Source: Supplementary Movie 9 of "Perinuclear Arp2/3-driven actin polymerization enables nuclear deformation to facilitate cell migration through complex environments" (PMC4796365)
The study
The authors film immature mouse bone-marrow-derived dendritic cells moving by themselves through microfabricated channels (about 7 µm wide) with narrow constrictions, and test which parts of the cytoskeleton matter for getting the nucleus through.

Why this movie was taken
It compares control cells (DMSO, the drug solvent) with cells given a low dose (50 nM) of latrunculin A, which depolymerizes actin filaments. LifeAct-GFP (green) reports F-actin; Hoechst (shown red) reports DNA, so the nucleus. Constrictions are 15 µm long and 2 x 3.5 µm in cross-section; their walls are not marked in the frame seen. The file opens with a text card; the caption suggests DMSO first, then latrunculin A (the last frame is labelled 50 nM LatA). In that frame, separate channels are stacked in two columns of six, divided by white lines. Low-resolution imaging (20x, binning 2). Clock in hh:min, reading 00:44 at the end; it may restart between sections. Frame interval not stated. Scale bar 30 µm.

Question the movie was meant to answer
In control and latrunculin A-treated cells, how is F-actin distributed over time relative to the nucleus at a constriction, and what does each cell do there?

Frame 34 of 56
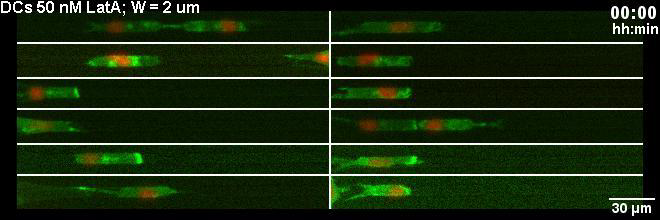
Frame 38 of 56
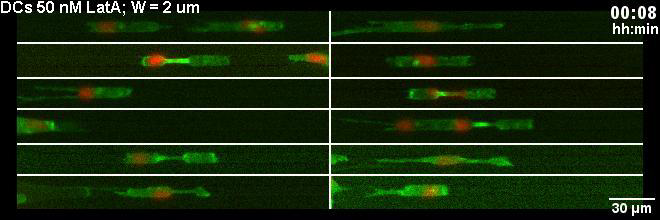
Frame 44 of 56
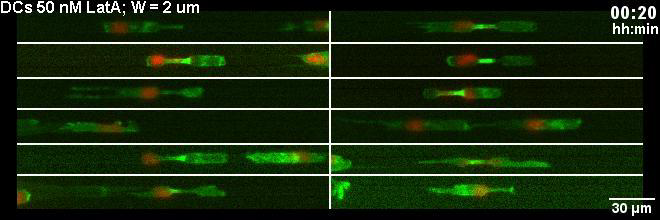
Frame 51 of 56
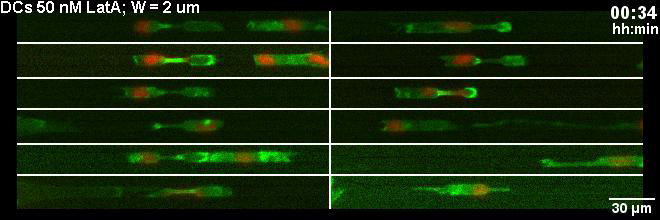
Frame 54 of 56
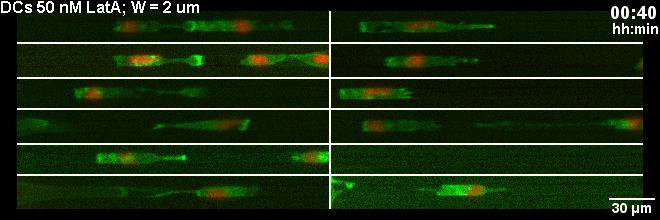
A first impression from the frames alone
Under latrunculin, bright neck actin can precede nuclear entry and disappear as the nucleus goes in. Seen: the fifth left cell has a bright wedge of LifeAct in the gap at 00:18-00:20 with a round nucleus outside. At 00:22 the neck is dim and the nucleus stretches into it. The leading fourth right neck fades as its nucleus enters by 00:14. The second right cell keeps a short bright plug directly ahead of a nucleus that never enters. In controls the neck is typically brightest around the narrowed nucleus. Inference: poorly renewed actin may act as an obstructing plug that must be cleared rather than as a squeezing shell, so amount alone would mislead. The treated third left and fifth right nuclei enter with actin present, so the rule is not universal.

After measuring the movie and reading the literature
Neck actin sometimes shifts before nucleus enters
In two drug-treated immune cells out of ten whose nucleus entered a narrow gap, bright actin gathered in the gap first and was mostly gone when the nucleus went in; the paper already describes actin ahead of the nucleus, untreated cells can show it too, and nothing here shows that it blocks passage.

The tests that could decide the first reader's mechanism, actin turnover by photobleaching and local release of neck actin, cannot be run on these files. What follows concerns timing only.

The description is right for the named cells. In treated L5, gap LifeAct climbs to 760 at frame 41, declines to 459 by frame 44 with the nucleus outside, and is 115 as the nucleus stretches in at 45. In treated R4 it falls from 601 to 288 to 108 as the nucleus goes through. R2 holds a plug before a nucleus that never enters. This strong form is 2 of 10 treated cells that enter, and only L5 clears before entry. Gap actin at entry is above its earlier maximum in 9 of 10 controls; the treated median is lower (1.11 v 1.81, p=0.026), but the count of cells below 1 (4 v 1 of 10, p=0.30) and the lag (p=0.24) do not separate the groups.

The signal seems partly displaced rather than destroyed. In L5 it shifts from the proximal to the distal third of the gap; in R4 the gap loses 7.5k as the front gains 8.8k. Against this, L5 loses 18% of total green and R4's centroid does not advance as it dims.

The pattern does not need the drug. Control L1 keeps a plug and retreats. Control R6 builds the plug (958), dips to 625, then enters and passes. In other drug-free movies it is rare: 1 of 11 entries, and that one only partial.

Does the actin obstruct? Of five cells with a plug ahead of the nucleus, three enter as or after it dims and two retreat, perhaps dimming because they retract. Elsewhere, nuclei usually enter while neck actin rises. Clearing is therefore neither necessary nor shown to be sufficient. L5 is a poor witness: an oncoming cell merges with its front at the very frame of entry, and it later withdraws.

The source paper has the core. It reports actin assembling in front of the nucleus before entry, shows and plots it in Fig 4b-e, and Supp Fig 8C cell 1 is the same kind of event under latrunculin. Figs 2 and 3 give the passage rates and the control pattern. PMC12307229 later finds constriction actin ahead of the dendritic cell nucleus and gives it a path-opening role.

What is left is small: two passing cells with strong early neck actin, a class the paper says it never saw in 88 passing cells, although its scoring rule may differ. My reading, about 60% likely, is mistimed confinement actin that leaves the gap partly forwards. The mechanism and any drug effect are untested.

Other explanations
(a) Obstructing plug that must be cleared, about 8%. Among five cells with a bright neck and gap R at most 9% (LatA L5, R4, R2; control L1, R6), dimming is followed or accompanied by entry in three (L5, R4, R6) and by retreat in two (R2, L1). Hence clearing is not sufficient, although in the two retreats the dimming may be a result of retraction, so this is weak evidence. It is not necessary: 9 of 10 controls and 10 of 11 other drug-free entries occur with neck actin rising. Control R6 (dips, then enters and passes) is the best case for the idea and speaks against drug specificity.
(b) Neighbour contact as trigger, about 12% overall, plausible for L5: an oncoming cell is 18 px away at f44 and merged at f45, exactly at entry. R4 has a follower in contact at f39-40. Against: Movie 6 cell B enters with the neighbour 210 px away.
(c) Nucleus displacing LifeAct volume, or chance among few cells, about 20%. It could explain the R4 drop, which coincides with entry; it cannot explain L5, which falls before entry, and 9 of 10 controls change in the opposite direction.

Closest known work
PMC4796365 (source, opened): same event type, illustrated and plotted; differs in linking early neck actin to non-passage only. PMC12307229 (passages opened): dendritic cells consistently show intense LifeAct in the constriction in front of the nucleus, stronger when narrower, and the central pool pushes outward to open a path. Same: actin ahead of the nucleus without latrunculin. Differs: chemotaxis, constriction at entrance, a helping rather than blocking role. PMC12889812 (search abstract only): central actin in zebrafish neutrophils. Left as new: only that LatA R4 and control R6 pass after strong early neck actin.

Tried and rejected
Absolute-threshold gap finding failed for dim cells; replaced by equivalent width. A 20% gap-fill entry rule crashed and mis-scored fast entries; replaced by half-maximum Hoechst. My earlier statement that total green does not fall was wrong for L5 (18% fall). My earlier 'clear repeat' in Movie 6 is reduced to partial. LatA specificity rejected as unproven (control L1, R6). Neighbour contact as a general trigger rejected.

